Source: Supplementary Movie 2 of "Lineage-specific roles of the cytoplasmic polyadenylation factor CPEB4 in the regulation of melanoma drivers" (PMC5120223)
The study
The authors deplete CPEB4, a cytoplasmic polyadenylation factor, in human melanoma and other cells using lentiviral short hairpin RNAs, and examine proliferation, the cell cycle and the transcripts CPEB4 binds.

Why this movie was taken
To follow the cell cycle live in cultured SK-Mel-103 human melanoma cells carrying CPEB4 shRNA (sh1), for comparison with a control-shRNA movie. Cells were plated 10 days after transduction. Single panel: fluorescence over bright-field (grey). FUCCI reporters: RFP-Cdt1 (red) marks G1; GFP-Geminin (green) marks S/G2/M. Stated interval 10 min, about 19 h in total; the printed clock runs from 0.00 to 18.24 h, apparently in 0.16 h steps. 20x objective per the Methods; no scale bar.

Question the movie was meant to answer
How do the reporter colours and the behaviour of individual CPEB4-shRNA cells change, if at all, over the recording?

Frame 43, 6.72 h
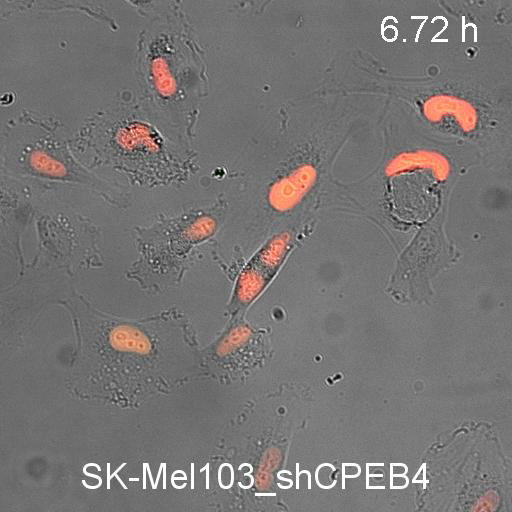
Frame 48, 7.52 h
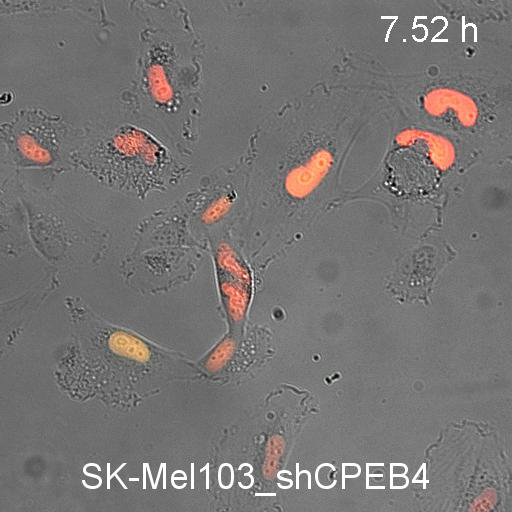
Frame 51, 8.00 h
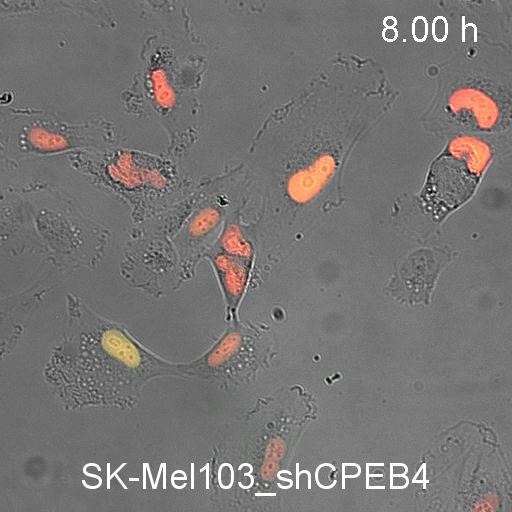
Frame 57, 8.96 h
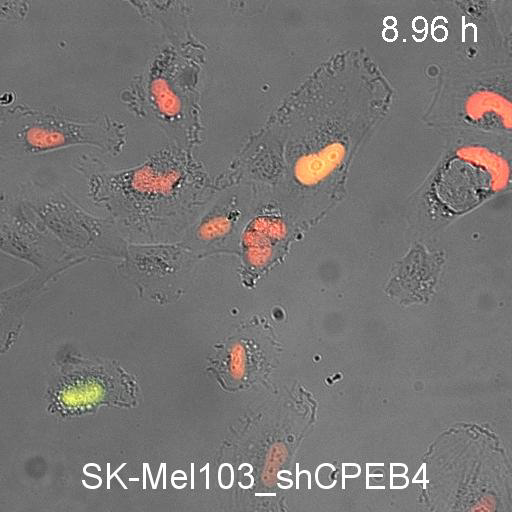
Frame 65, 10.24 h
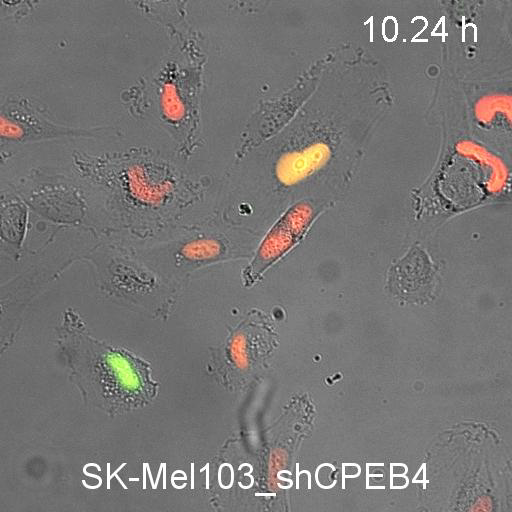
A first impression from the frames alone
A possible complete cell cycle of about 11.5 h inside a mostly G1-like CPEB4-shRNA culture. The notes treat the division near 6.4-6.56 h and the rounding at 18.08 h as separate events. Across the contact sheets, an unlabelled cell occupies almost the same position beside the oval-nucleus cell at 6.72, 7.52, 8.96, 10.24, 11.84, 12.64, 14.08, 15.20 and 16.48 h, then becomes the sphere with diffuse Geminin. If it is one cell, a daughter born near 6.5 h re-entered mitosis near 18.1 h. That is short for a human melanoma cell and contrasts with neighbours holding Cdt1 for the whole movie. The mother's interval of roughly 5.5-6 h from Cdt1 loss to rounding would fit the same fast lineage. It would suggest a split population (fast cyclers and arrested cells) rather than uniform slowing. The fast cells may have kept CPEB4, or may tolerate its loss. Lineage continuity is inferred from sampled frames.

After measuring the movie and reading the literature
One CPEB4-shRNA cell cycles in about 12 hours
In a melanoma culture where knocking down CPEB4 is meant to stop cell division, one newborn cell was followed frame by frame from birth to the rounding-up for its own division about 12 hours later, but a film this short cannot show whether that is unusually fast, and the paper already counts many knockdown cells as dividing normally.

What cannot be said comes first. No control cell was followed from birth to its own division, the film carries no CPEB4 signal, and it ends two frames after the cell of interest rounds. Whether this cell is fast, whether it kept CPEB4, or whether it tolerates its loss is therefore untested.

What can be seen is simple. A flat cell loses a dim Cdt1 signal in the first five frames, passes a colourless neighbour without a swap of identity, rounds at frame 39 and is two cells at frame 42. One daughter wanders to the upper right and is lost near the clock text. The other stays beside the oval-nucleus cell in every frame, gains faint Geminin from about frame 77-85, and is a Geminin-filled sphere at frame 114. That is 72 frames, 12.0 h at the stated interval or 11.5 h by the printed clock. The first reader's lineage guess was right, for one daughter.

This cell is not a lone exception. Five divisions finish in the field, four two-way and one three-way, among about 15 starting cells, while several red neighbours never change. That some cells cycle and some do not is already in the paper: Fig. 4b reads about 53% normal and 42% blocked. About half the CPEB4 message remains in this line (Supplementary Fig. 3d), though the protein blot shows strong loss (Fig. 3a). These are population values and do not tell which cells lost CPEB4. The lineage does qualify the movie caption, which says cells that progress show obvious mitotic defects.

The claim of a fast lineage is not supported. A 19-hour film can only close short cycles. The mother takes 5.7-5.8 h from last visible red to rounding; the three-way-dividing cell takes about 4 h and one control cell about 4.5-5.2 h, so she is not quick. Colour times also depend on reporter brightness. A split population caused by knockdown is not shown either: of two control daughters followed part-way, one was green 4.5 h after birth and the other still red about 15 h after.

Splits between arrested and cycling cells are known in drug-treated melanoma (PMC7979728) and in unperturbed cells (PMC5364389). What is left as new is one timed lineage. I rate it real, ordinary, and of modest interest.

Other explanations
(1) Wrong identity, another cell rounded at 114: about 5%; continuity is by eye but every frame was seen. (2) A distinct fast lineage, faster than control: about 8%. For: 12 h looks short, and the control grows more slowly on average (by eye about 46 to 86 cells, migration uncorrected). Against: a 19 h film can close only short cycles; the mother's 5.7-5.8 h from loss of visible red to rounding is LONGER than in the bottom shCPEB4 cell (red near 0 by frame 78, rounding 101-102, about 4 h) and in one control cell (red near 0 by frame 45-49, rounded by 76, about 4.5-5.2 h), although these times depend on reporter brightness. (3) Two populations caused by escape from knockdown versus tolerance of it: untestable here. (4) The last rounding is detachment or death, not mitosis: about 7%; smooth sphere with spread Geminin, but two frames only.

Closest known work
Nearest: PMC5120223, the source (opened in passages): same film, cyclers versus G1-blocked already counted in Fig. 4b; left as new is one lineage with a birth-to-rounding time, n = 1. PMC7979728 (opened in passages): tracked melanoma cells under BRAF inhibitor split into quiescent cells and cycling escapees; different perturbation, thousands of cells. PMC5364389 (opened in passages): unperturbed RPE1 daughters vary between short G1 and p21-linked arrest. PMC8984298 (opened in passages): melanoma FUCCI spheroid model; no comparable time found. PMC9575185 (not opened, abstract in search only): stochastic re-entry during MEK-inhibitor G1 arrest. CPEB4 single-cell searches found nothing closer.

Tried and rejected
Measured against the reading: (a) the bottom shCPEB4 cell and one control cell go from near-zero red to rounding faster than the mother, so her interval is not evidence of a fast lineage; my earlier eye estimate of about 6 h for the bottom cell was wrong, the measured value is about 4 h. (b) Control daughters also split in fate. (c) First visible green is not S-phase onset: a dim control cell was visibly green only about 15 frames before dividing, while a bright one was green about 55 frames before. Failed tools: automatic green tracks swap identity in the dense control; the ring detector gave mostly false events at low threshold and at high threshold found only 1 of the 5 shCPEB4 divisions. The 41 control events in that gallery include dead cells and nuclei (about 25 looked mitotic by eye), so no division rate is compared between films.

